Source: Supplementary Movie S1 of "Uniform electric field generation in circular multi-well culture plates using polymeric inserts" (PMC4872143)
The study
The authors design a layered plastic (PMMA) insert for round culture wells, intended to apply a direct-current electric field (EF) to cells over a large area. They test it with NIH/3T3 mouse embryonic fibroblasts, measuring cell migration and the orientation of the cells' long axes.

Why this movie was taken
It is the cell test of the circular insert, accompanying the still images of cells without EF and with 300 mV/mm EF. The file opens with a title card. Imaging is phase contrast with no fluorescent markers, one image every 5 min. The text describes 5 h of tracking, but the clock in the last frame reads 600 mins; how the file is divided between conditions is not certain from the text and the two frames seen. In the last frame a red "EF" label with a double-headed horizontal arrow marks the field axis; which side is the cathode is not clear from it. Scale bar 200 µm.

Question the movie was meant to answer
Do the position, direction of movement, shape or orientation of the fibroblasts change over time in the insert, and does this differ with and without the field?

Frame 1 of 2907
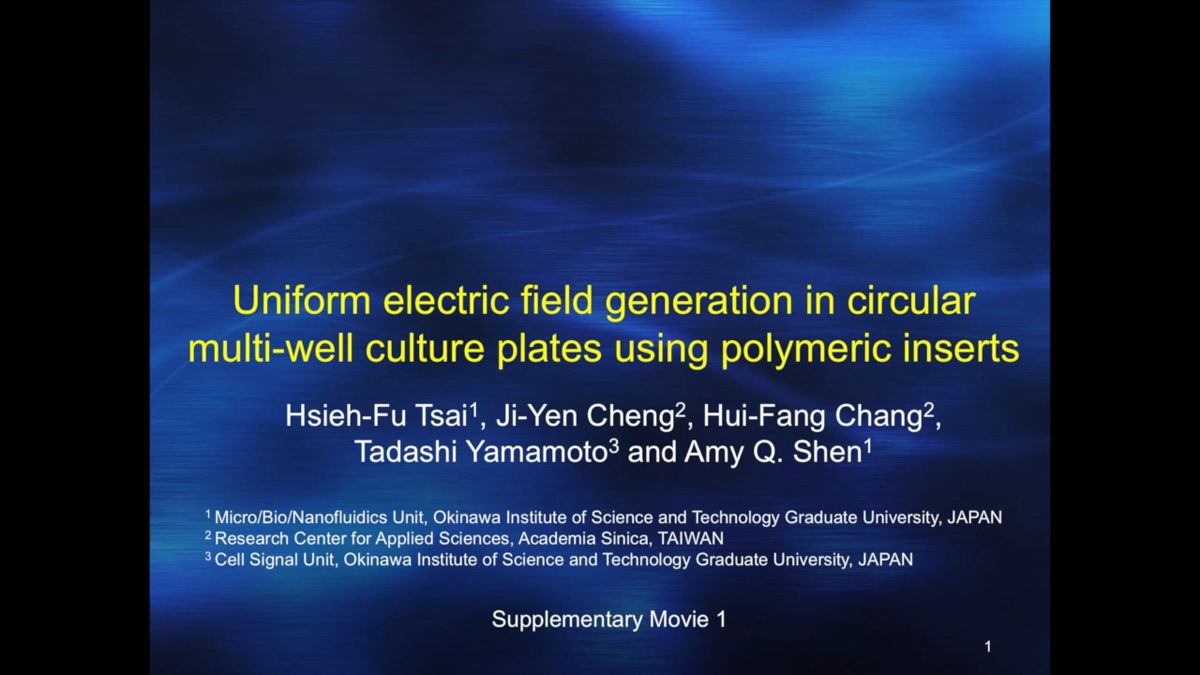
The system is a sparse-to-moderate culture (probably; no cells are visible yet) of NIH/3T3 fibroblasts, mouse embryonic cells that crawl individually on the well floor. A fibroblast normally advances by Rac- and Arp2/3-driven actin assembly in a lamellipodium, grips through integrin adhesions, and pulls its rear forward with myosin II. Without an external cue, polarity is set internally and drifts, so cells turn and the population has no shared heading.

The experiment asks whether a steady field biases that polarity. At 300 mV/mm, a cell spanning 50 µm along the field has about 15 mV across its length. The resistive membrane largely shields the cytoplasm, so the cue must probably be read at the surface, through redistribution of charged membrane proteins or local changes in channel activity and calcium, then relayed through PI3K and Rho-family GTPases. In other work, 3T3 cells often migrate toward the cathode and turn their long axes perpendicular to the field, which reduces the voltage drop along each cell. Migration bias and axis alignment can be separable, so both need tracking.

The cells' present state is unknown: this frame is only the title card, giving no evidence of shape, heading, orientation or field exposure.

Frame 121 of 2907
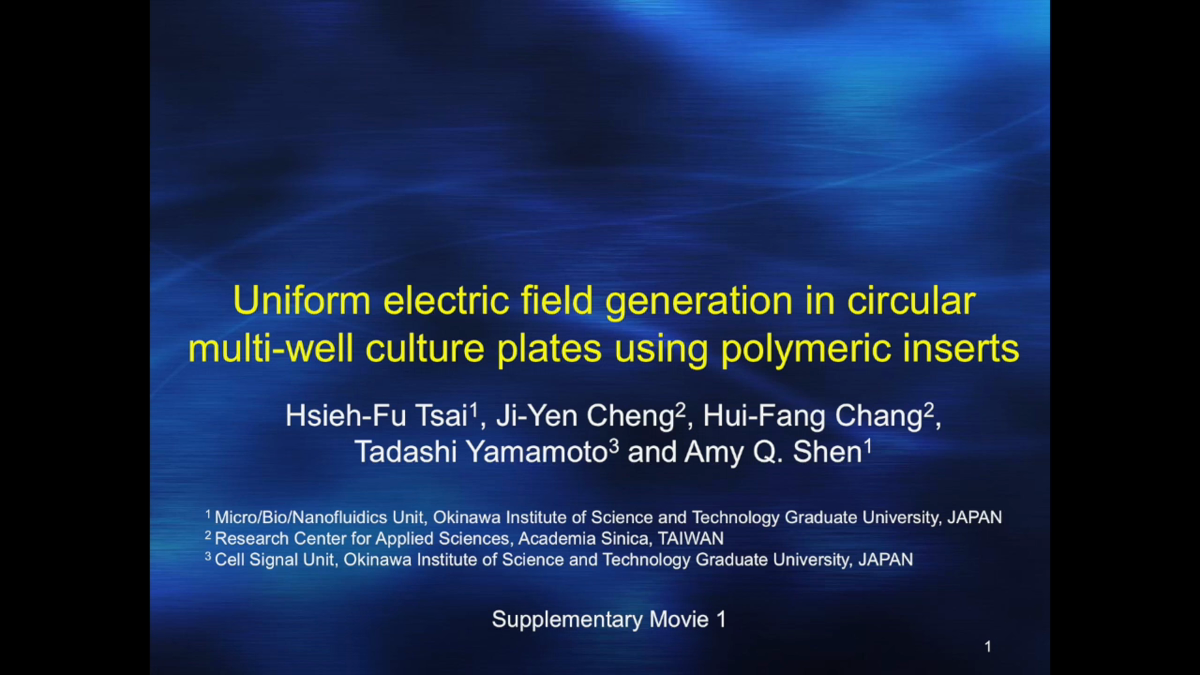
The fibroblasts are still out of view: the title card is unchanged through frame 121, so this interval says nothing about their position, shape, heading or response to the field. It also marks no elapsed culture time. The 5-min imaging interval cannot be applied to these frames, and cell speeds will have to be read against the clock shown with the cells, not the frame count.

When cells appear, the first view matters as a baseline. A fibroblast's long axis probably carries a history of adhesion, neighbour contact and stress-fibre arrangement, so some alignment could exist before any field acts. A field effect would be better supported by axes that rotate progressively, or by tracks that acquire a shared heading, than by a single snapshot of elongated cells.

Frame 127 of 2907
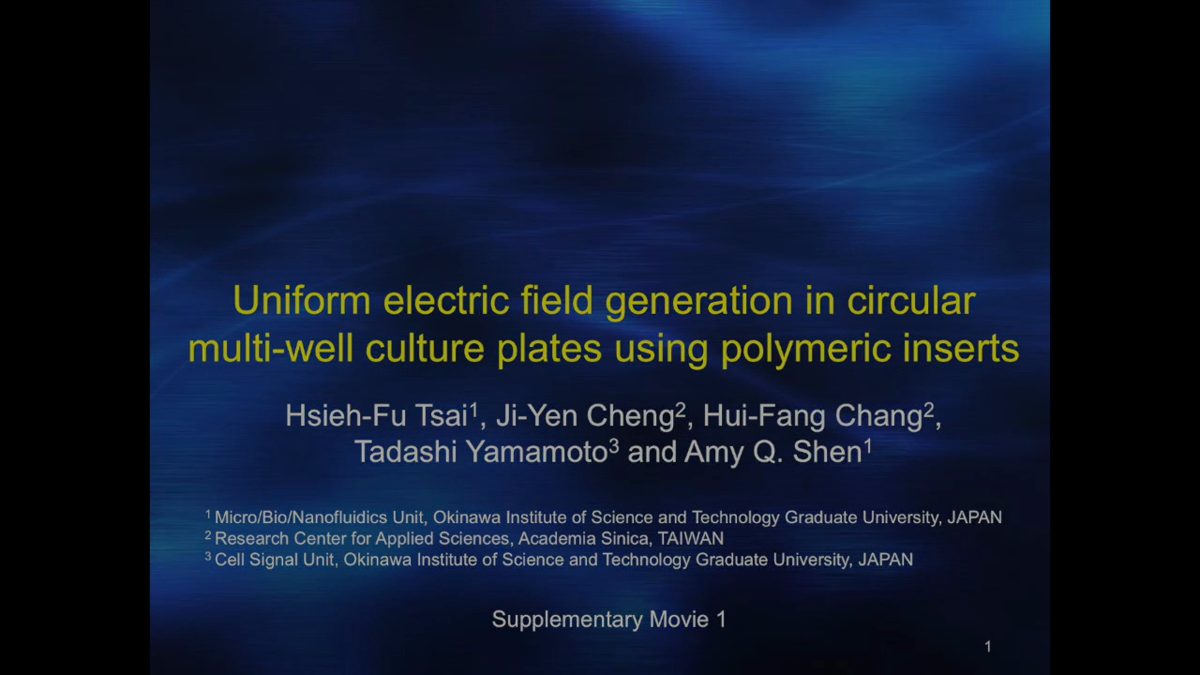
The fibroblasts have still not appeared, so nothing can be said yet about their shape, heading or response to the field. The title card is only fading out, a video transition in which no culture time passes and no cell changes brightness.

The first cell view will probably follow soon, and its condition matters as much as its content. If those cells are field-free, they give the baseline for how far 3T3 cells wander and turn on their own; if the field is already on, early reorientation may have been missed. In other work, membrane and signalling responses to a field can begin within minutes, while rotation of a fibroblast's long axis usually takes hours, because the cell must dismantle old adhesions and stress fibres and rebuild them along a new direction. At one image per 5 min, this movie could follow the slow rotation but not the earliest signalling.

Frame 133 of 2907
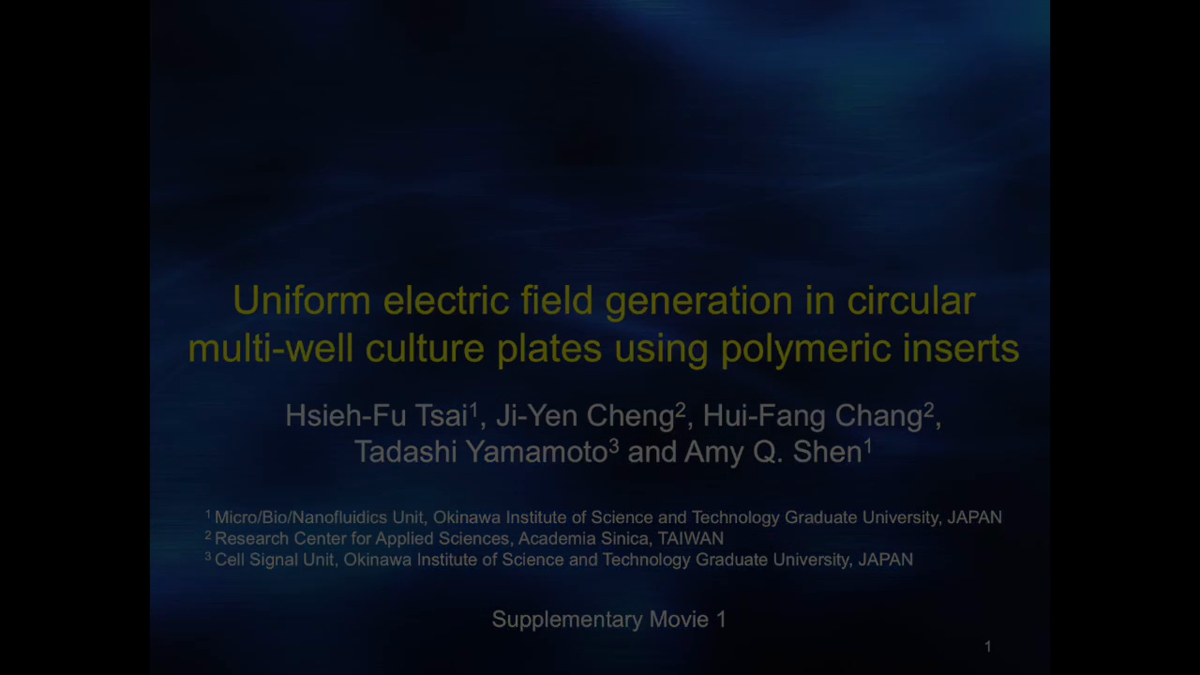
The fibroblasts are still not in view: the title card has only dimmed further, so this interval shows nothing of their adhesion, crawling or orientation, and no culture time can be assigned to it.

When the cells appear, two aspects of their behaviour should be judged separately. A fibroblast that keeps extending and retracting protrusions without moving its cell body has active actin assembly but no stable front, whereas one that moves its body has coupled protrusion to adhesion turnover and rear contraction. A field could probably bias where protrusions form well before it changes net displacement, so protrusion direction may be the earlier sign. A drift shared equally by all cells and by debris would instead point to stage or fluid movement, not directed migration.

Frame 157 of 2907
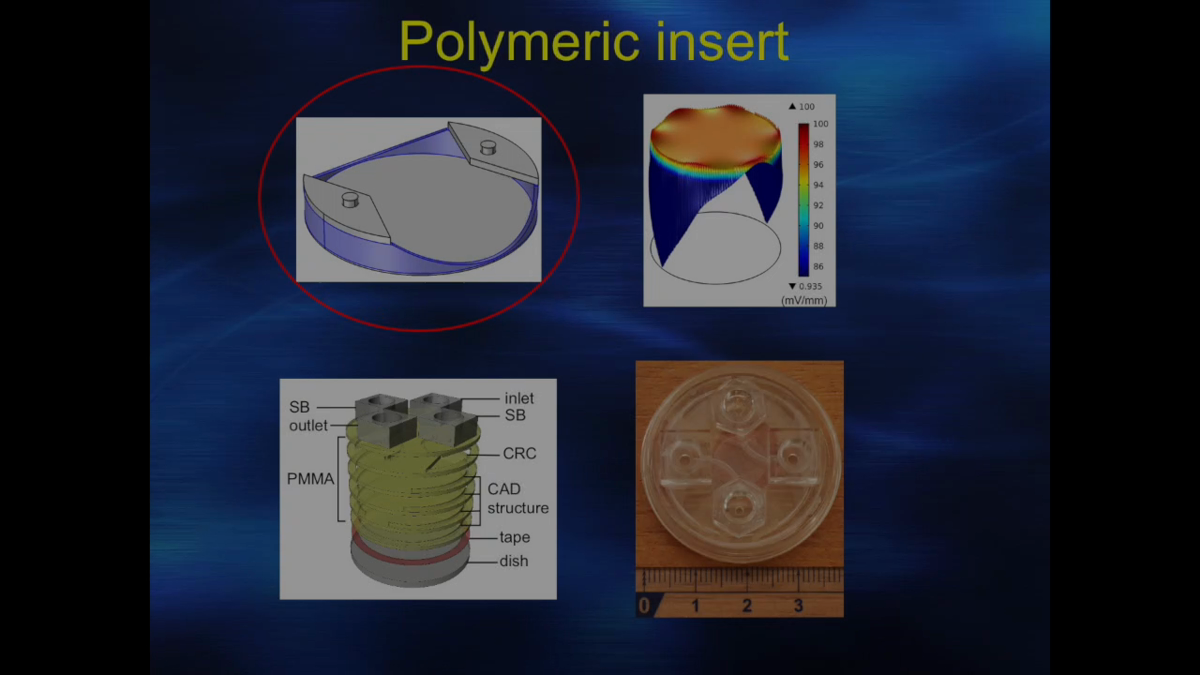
The fibroblasts remain out of view, but the slide now fading in describes the electrical environment they will live in. The plotted field forms a broad plateau, mostly around 96–98 mV/mm, and drops steeply at parts of the rim. This appears to be a model result, not a cell response. If the 300 mV/mm test scales the same way, cells across the central floor should receive nearly the same cue, so differences between neighbours would more likely reflect their own polarity, adhesion or contacts than uneven stimulation. Cells near the rim could respond more weakly.

The insert is taped to the dish, with inlet, outlet and parts labelled SB, probably salt bridges. These normally keep electrode products and pH changes away from cells, which could otherwise alter migration by stressing them. Heating and flow remain possible confounders, so a field-free culture in the same insert is still the essential comparison.

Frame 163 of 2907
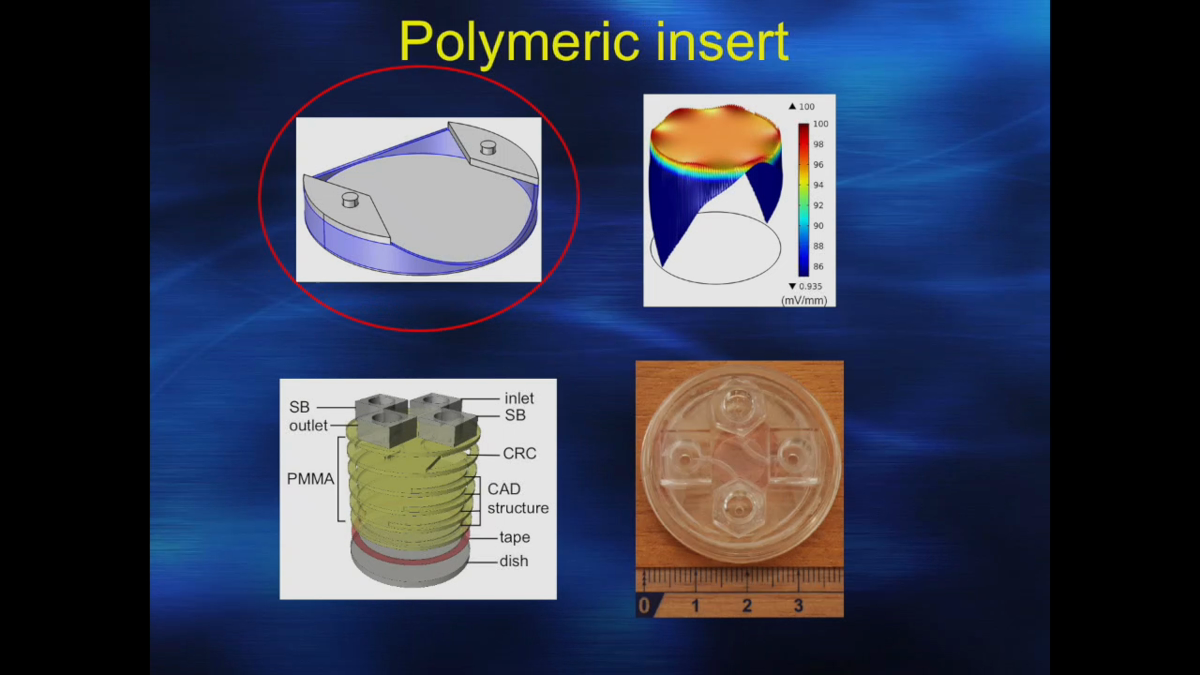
The fibroblasts are still not in view. The device slide has only come up to full brightness, so no culture time has passed and no cell has moved or turned.

The slide does add a sense of scale. Against the ruler, probably in centimetres, the dish is a little under 4 cm across, and the tinted area at its centre is probably culture medium. A fibroblast of about 50 µm is tiny compared with that floor, so a whole microscope field should sit within one small patch of the modelled plateau, and neighbouring cells there should feel nearly the same voltage gradient. The model's minimum, 0.935 mV/mm, means that cells at the weakest points would have almost no electrical cue. Where the imaged cells lie therefore matters: a weak response near those points could reflect a weak stimulus rather than unresponsive cells.

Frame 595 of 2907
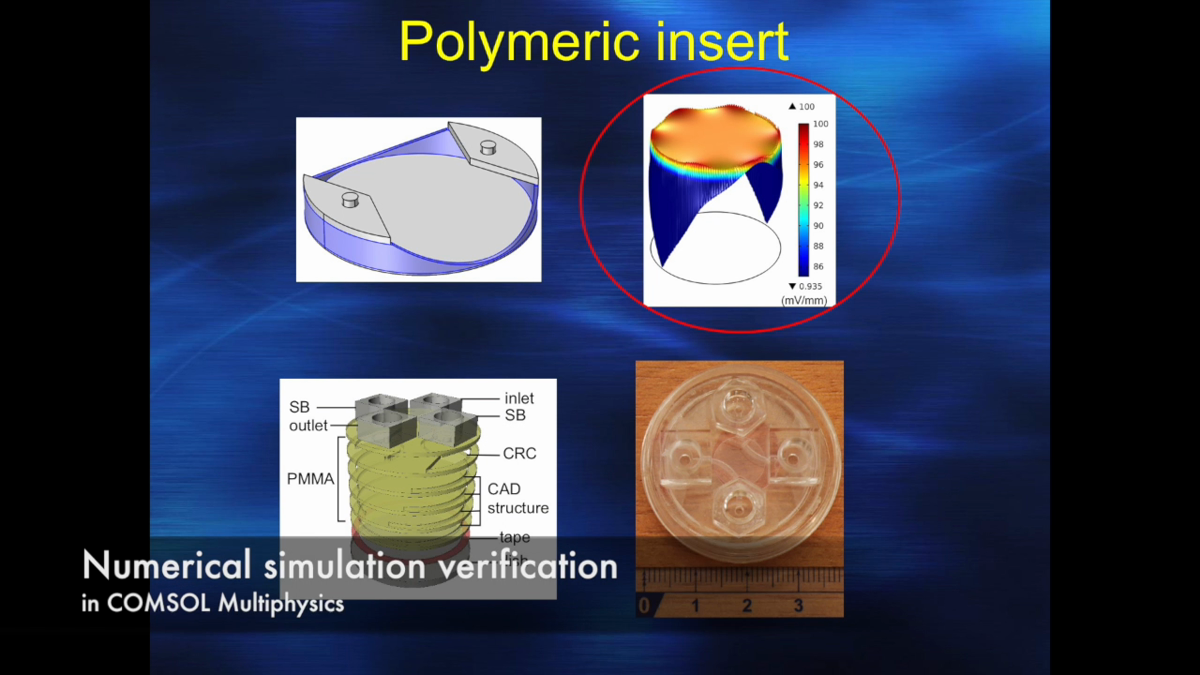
The fibroblasts are still not in view and no culture time has passed. The captions now identify the first drawing as the fluid volume in the insert and confirm that the field plot is a COMSOL simulation, so it predicts the cells' stimulus but is not a measurement made beside them.

In that fluid, ions in the medium carry the current past the cells, and the local field equals current density divided by medium conductivity. In a round well of constant depth, current would spread out across the wide middle, so cells there would feel a weaker field than cells near the current entry points. The drawn volume seems shallower around its wide middle than near its ends, which would probably compensate by keeping the conducting cross-section similar. Any cell response will still depend on the real chamber matching this geometry: a leak or a change in medium conductivity could alter the cue without any change in the cells' sensitivity.

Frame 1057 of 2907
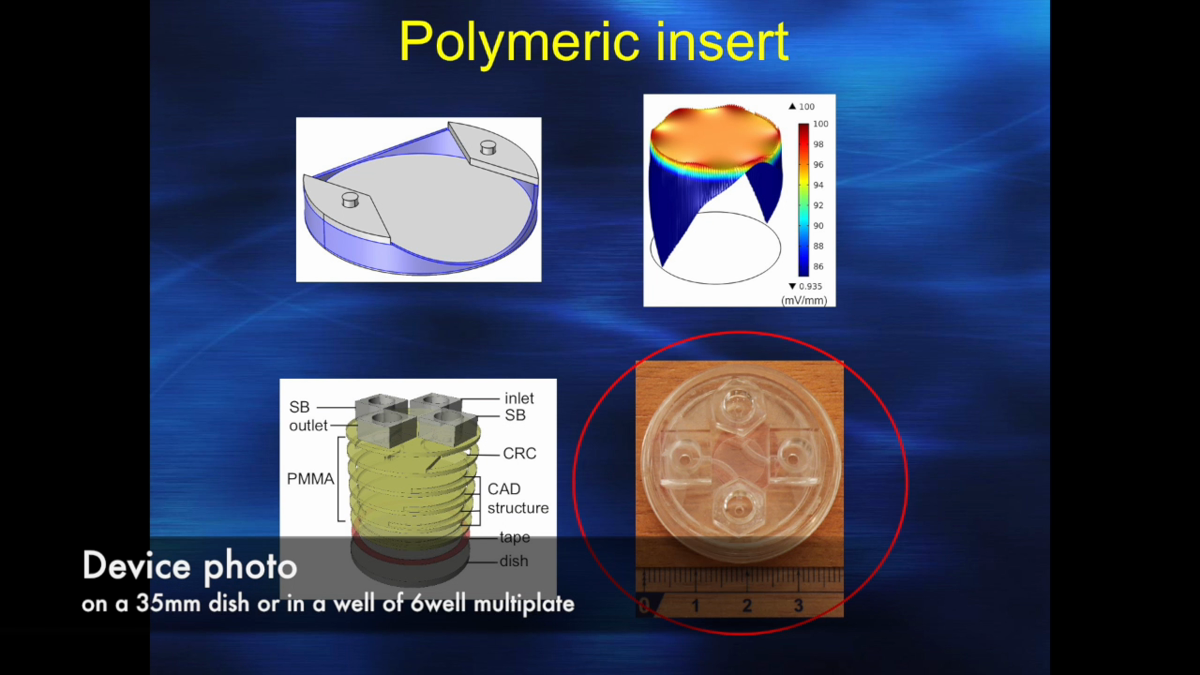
The fibroblasts are still not in view and no culture time has passed, but the captions now say more about where they will live. The insert sits on a 35 mm dish or in a well of a 6-well plate, so the cells probably grip ordinary culture plastic through integrins bound to adsorbed serum proteins. Their adhesion and baseline crawling should then resemble those in routine culture, provided they tolerate confinement: a shallow, PMMA-roofed volume holds little medium and slows gas exchange, so over hours oxygen loss or acidification could slow migration without any electrical effect.

The fabricated device is called "approximated", and its stacked PMMA sheets probably reproduce the modelled smooth roof as steps. Cells beneath a step might therefore feel a slightly different field from the simulation. Such small differences would more plausibly alter the strength of a response than create a shared heading.

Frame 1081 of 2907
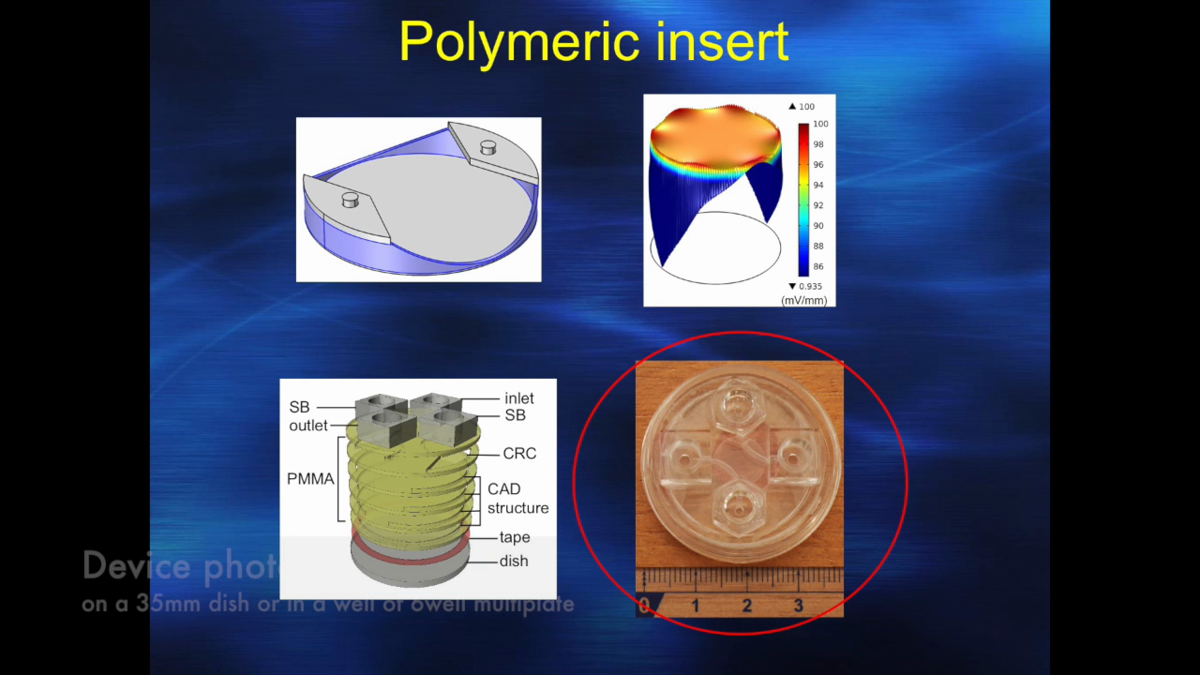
The fibroblasts are still not in view and no culture time has passed; only the device caption has faded, so there is no new evidence of crawling or turning.

The device layout does matter for reading their orientation later. The two ports labelled SB sit opposite each other, and the inlet and outlet form a second pair crossing them, so any medium flow would probably run roughly at right angles to the current, unless internal channels redirect it. Cells drifting toward one electrode would then be hard to blame on flow. Alignment is less clear-cut: fibroblasts turning perpendicular to the field would lie along the probable flow axis, and in other work sufficient shear can itself orient adherent cells by remodelling adhesions and stress fibres. Whether medium flows during imaging is unknown, so a field-free culture with the same perfusion would be needed to separate the two cues.

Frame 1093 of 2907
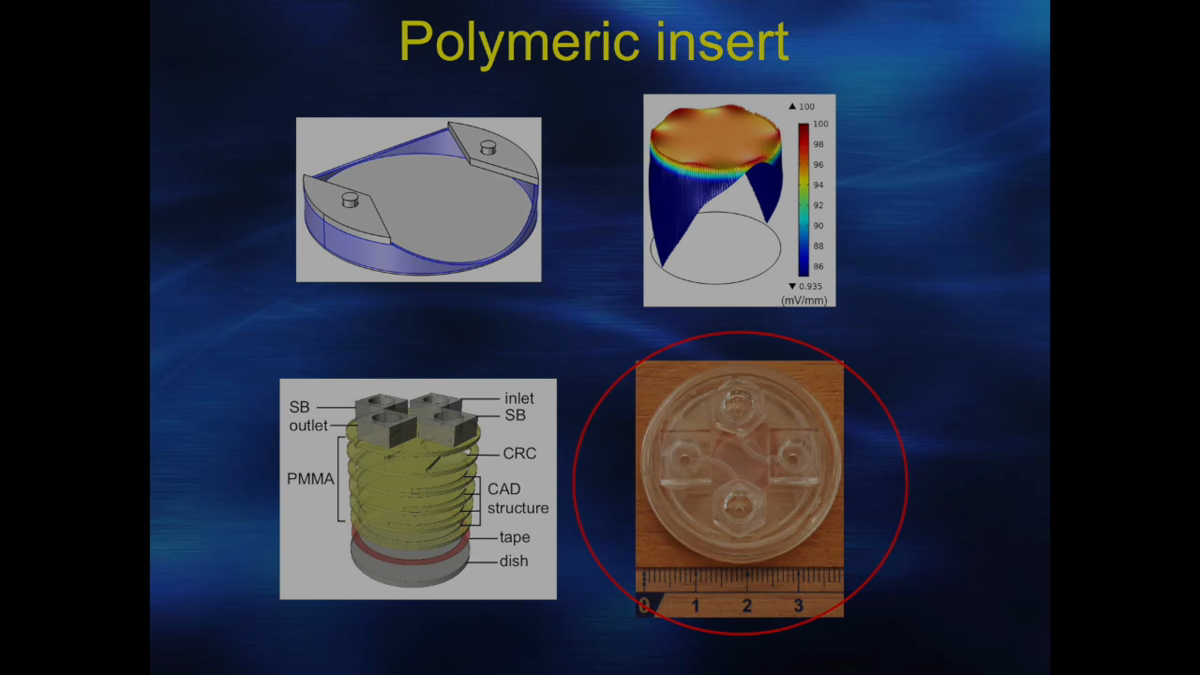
The fibroblasts are still not in view: the device slide is fading out as a whole, so no culture time has passed and nothing new is learned about how they crawl, turn or sense the field.

One aspect of their normal life will matter when they appear. In routine culture, 3T3 cells divide roughly once a day, so over several hours a fair fraction should enter mitosis. A dividing fibroblast dismantles most of its adhesions, rounds up, and then respreads as two daughters whose first axis and movement partly reflect the division plane. Brief rounding followed by two cells would therefore be division, not field damage, and such cells should be tracked separately. Lasting rounding or detachment across many cells would point instead to stress.

